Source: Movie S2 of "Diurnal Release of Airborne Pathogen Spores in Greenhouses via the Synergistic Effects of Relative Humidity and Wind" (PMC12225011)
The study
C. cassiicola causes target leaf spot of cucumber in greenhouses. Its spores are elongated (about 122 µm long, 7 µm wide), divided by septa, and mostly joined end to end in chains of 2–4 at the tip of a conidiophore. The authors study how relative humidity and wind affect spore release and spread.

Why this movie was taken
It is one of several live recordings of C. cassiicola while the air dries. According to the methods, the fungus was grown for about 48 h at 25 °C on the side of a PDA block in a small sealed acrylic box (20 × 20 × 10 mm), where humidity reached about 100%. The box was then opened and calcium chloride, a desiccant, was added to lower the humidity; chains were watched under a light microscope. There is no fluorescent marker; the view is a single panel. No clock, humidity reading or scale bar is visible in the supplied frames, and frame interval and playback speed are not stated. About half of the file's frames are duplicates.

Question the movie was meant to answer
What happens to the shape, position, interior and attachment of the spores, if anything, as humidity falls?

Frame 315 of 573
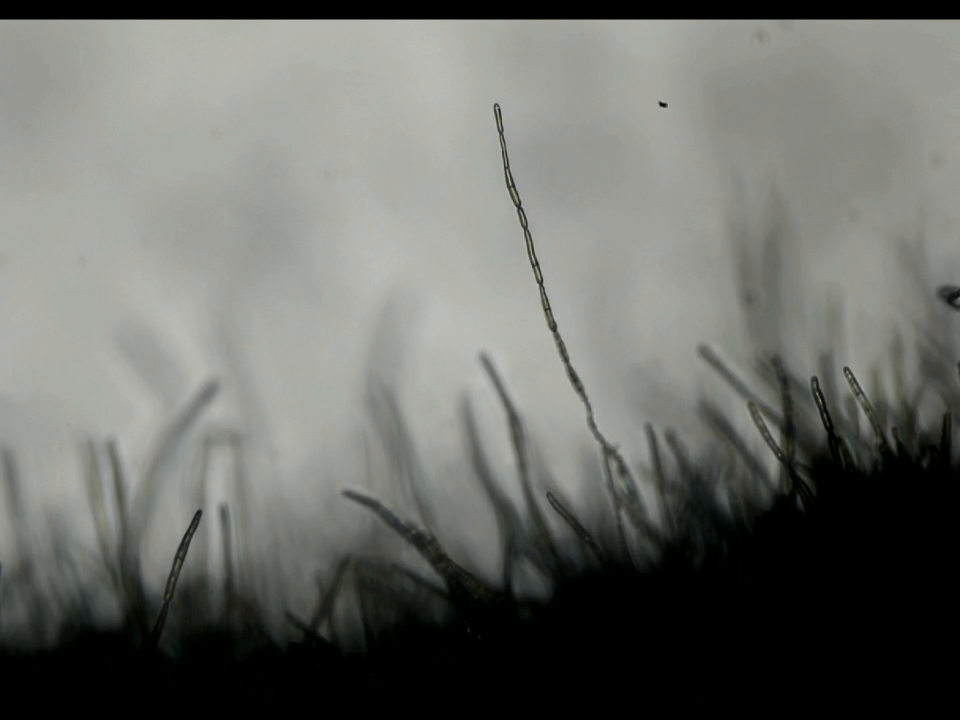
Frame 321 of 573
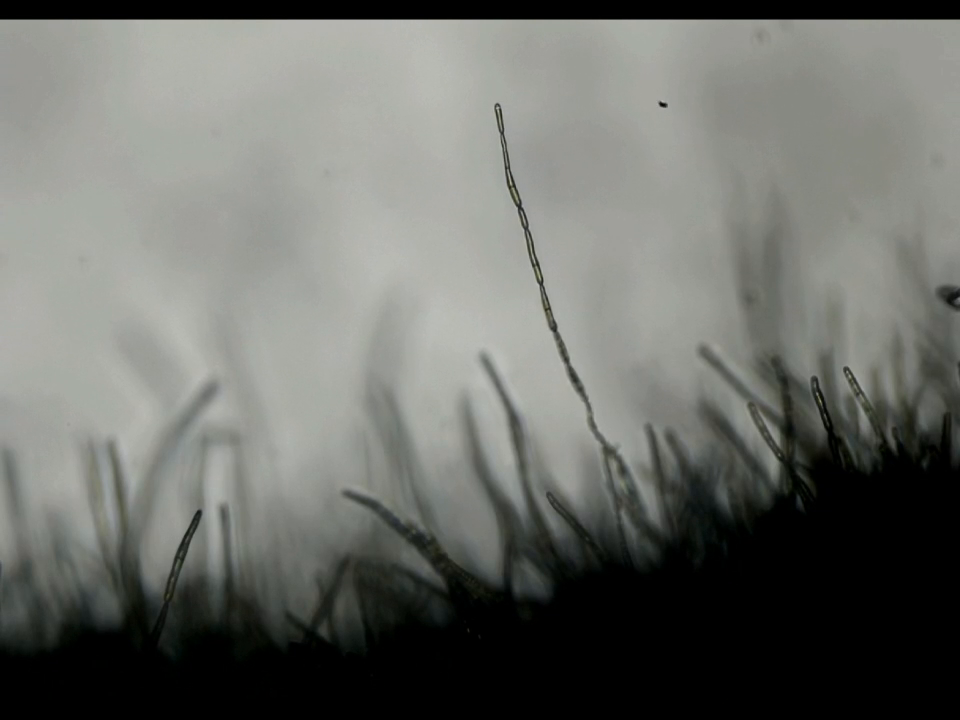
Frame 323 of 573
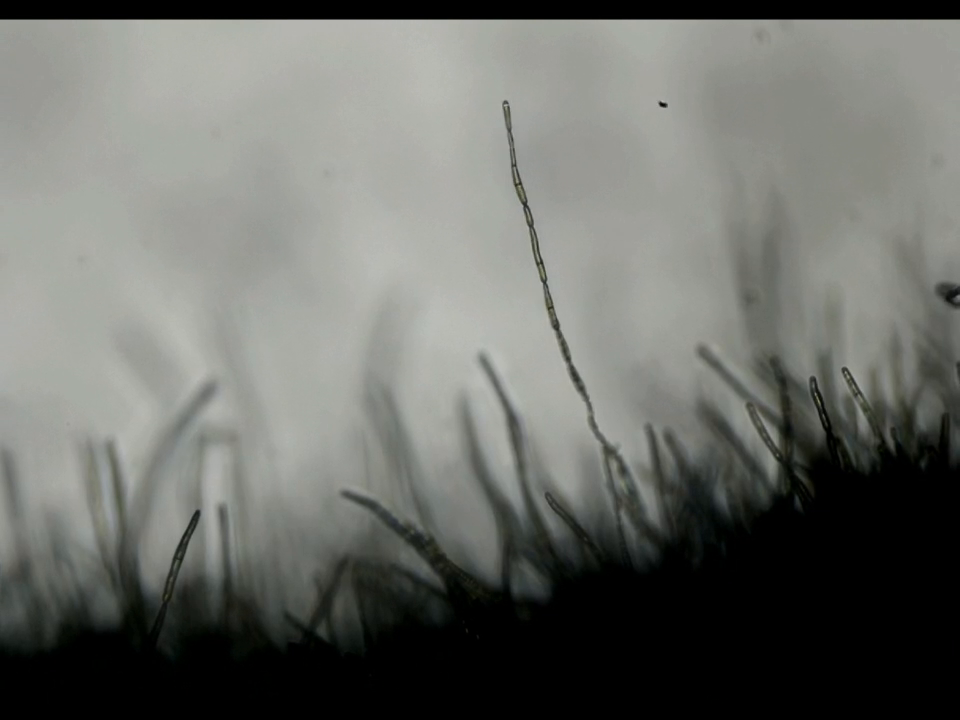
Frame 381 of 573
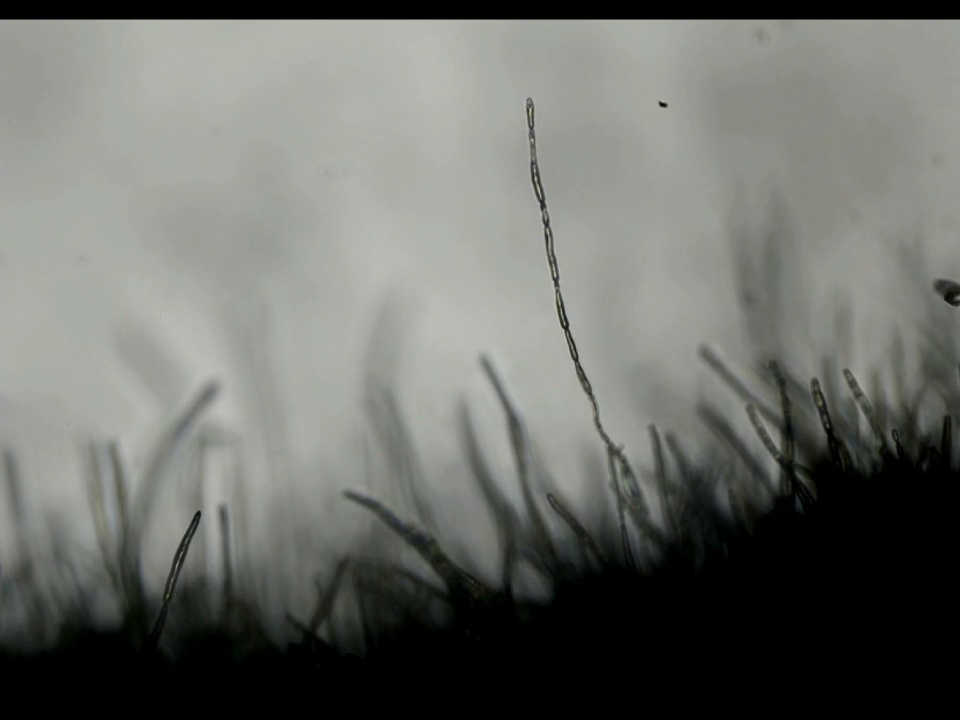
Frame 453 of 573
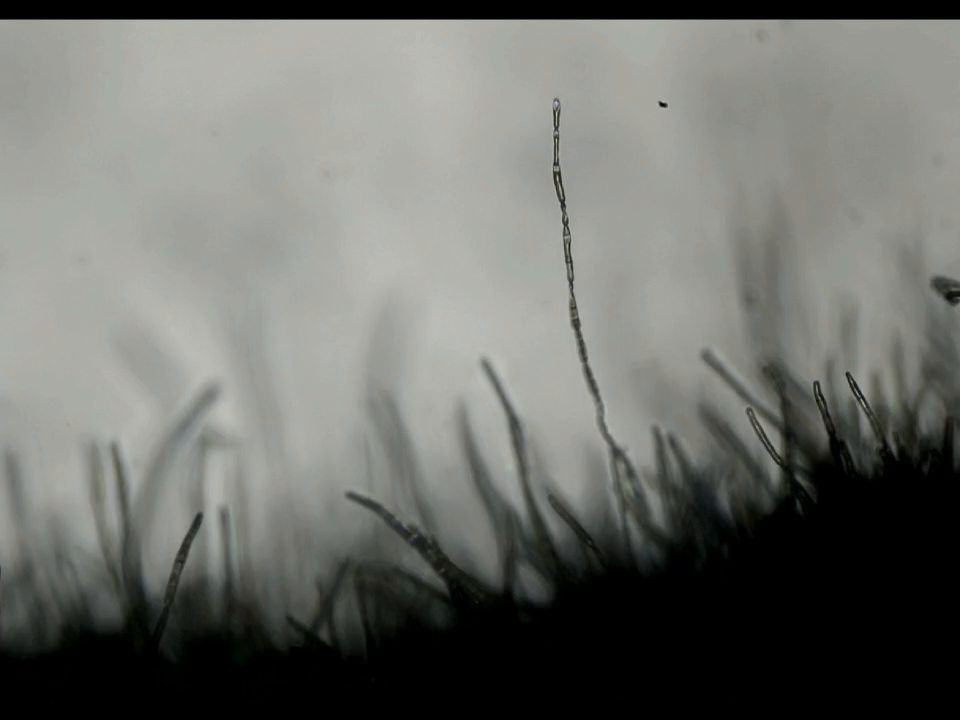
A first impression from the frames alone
The basal stretch works as a slow hinge that starts before the conidia visibly collapse. Seen: the tip starts a one-way turn just after frame 241, slows by about 295-321, steps at 323, then advances almost evenly to 573, passing vertical without stopping. The top conidium and the conidia below it turn through similar angles, and the slight kink between them persists, so most of the rotation is at the base. Strong pinching comes later (clear from about 381, marked by 453). Inference: the stalk wall dries unevenly and bends as a humidity-driven hinge, partly independent of collapse of the conidia. The kept kink favours in-plane bending over twisting about the stalk axis, though focus changes show some movement in depth. In a greenhouse this could carry spores into faster air before they break off. Drying as the cause is not shown.

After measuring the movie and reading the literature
Drying spore chain bends aloft first, base later
In one tall chain of fungal spores, filmed while the air was meant to be drying, a slow lean of about 21 degrees began mostly in the middle of the chain and only later became mainly a bend near the base, so it is not a basal hinge that leads.

Tests that this idea most needs cannot be run here: there is no humidity record, constant-humidity control, killed chain or depth measurement. Drying as the cause is therefore the experimenters' stated treatment, not something the movie shows.

What is seen, in one chain: a tall row of Corynespora conidia on a thin stalk starts a slow one-way turn at about frame 226-235 and has swung about 21 degrees by the end. Reference stalks move far less, so drift does not explain it. An abrupt jump at frame 323 also shifts the references and changes sharpness, and is probably a bump, refocus or edit.

The proposed basal hinge that starts before the conidia collapse is not supported. Narrow necks are already present in frame 1, so the chain is not intact when the turn begins. Early rotation is not mainly basal: by frames 300-322 the stretch 60-120 pixels above the knot had turned 0.6 degrees while the top had turned 5.6, and the largest local bends lay at about 120-180 pixels. Late in the movie the picture reverses: the same lower stretch turns 12 degrees while the top turns 6, and net rotation ends up mostly basal. The first reader was thus right about the end state and wrong about the beginning. The knot itself also shifts by about 15 pixels, so the support takes part.

One check went against my own first reading. Threshold widths suggested that several distal compartments narrowed just before the turn, but a threshold-free width found this in only 1 of 4 bands. Which comes first, further narrowing or turning, is unresolved.

Other movies: slow turning appears in Movie S3 (conidium 13 degrees, upper stalk 7, lower stalk 3 the other way) and hardly in Movie S1, where the chain breaks. A leading basal hinge appears in 0 of these 2.

My best explanation is passive, uneven shrinkage at several heights that adds up to a lean (about 65%, inferred). Support movement and tilt in depth probably contribute, and tilt could distort where the bend appears to lie.

The source paper already describes hyphae and spores that wrinkle, twist and jerk as humidity falls, slow pivoting in related fungi, and concave deformation and oscillation in this movie. Figures 2 and 3 show no bend angles. What remains new is a small kinematic detail from a single chain. Any gain from lifting spores into faster air is untested.

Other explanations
1. Basal hinge, starting first and partly independent of the conidia: about 10%. For: from frame 448 the base turns twice as much as the top; onset at the lowest 30 px (224-232) is as early as anywhere; 3 of 4 width bands do not show narrowing first. Against: only 11% of the early top rotation is present at s=60-120; necks already formed in frame 1; 0 of 2 other movies show it.
2. Movement of the support below the knot as main cause: about 15%, and a likely contributor. For: knot moves about 15 px relative to neighbours, first 30 px turn 10.9 deg. Against: rigid tilt would turn all segments equally.
3. Tilt in depth or rotation about the long axis projected into the image: about 10% as main cause, certainly a contributor. For: focus along the chain and visibility of septa change at about 250-345; arc length falls about 8 px. Against: smooth monotonic turn over more than 300 frames. It could also distort where the bend appears to lie.
4. Stage drift or splice: excluded for the slow turn (2 of 2 references), probable for the frame-323 jump. 
5. Air current: unlikely; the turn is one-way while neighbours move much less.

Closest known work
PMC12225011 (the only paper opened): same movie, same motion described in words (wrinkling, twisting, jerks, oscillation); slow pivoting at the attachment point for Curvularia and Botrytis, and strong hyphal deformation moving spores in Cladosporium. Different or left over: it gives no measured angles, bend location or time course for C. cassiicola. Its ref. 28, cited for jerks and bubbles in this species, was not read.
Seen only as search abstracts, not opened: PMC5777488 (moss capsule and peristome drying kinematics; measured humidity movement in spore release, different structure), PMC5056167 (sesame fruit hygroscopic bending; plant tissue), PMC9687187 (C. cassiicola sporulation and humidity; no motion in abstract). Six searches returned no fungal stalk-bending kinematics; older mycology literature is poorly covered by this search.

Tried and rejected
Stage drift as cause of the turn: rejected by 2 of 2 references. Basal-only bend: rejected for the early phase. My own first claim that several compartments narrow with the turn: withdrawn to 1 of 4 bands after a threshold-free width. Neck widths after about 400 are unreliable because of fringes and defocus. One S3 tracking point slipped and was dropped. Bright bands after about 425 resemble gas or lens effects although the legend says no bubbles; not pursued. Tests that could not be run: constant-humidity control, killed chains, humidity cycling, high-magnification wall imaging, depth measurement.

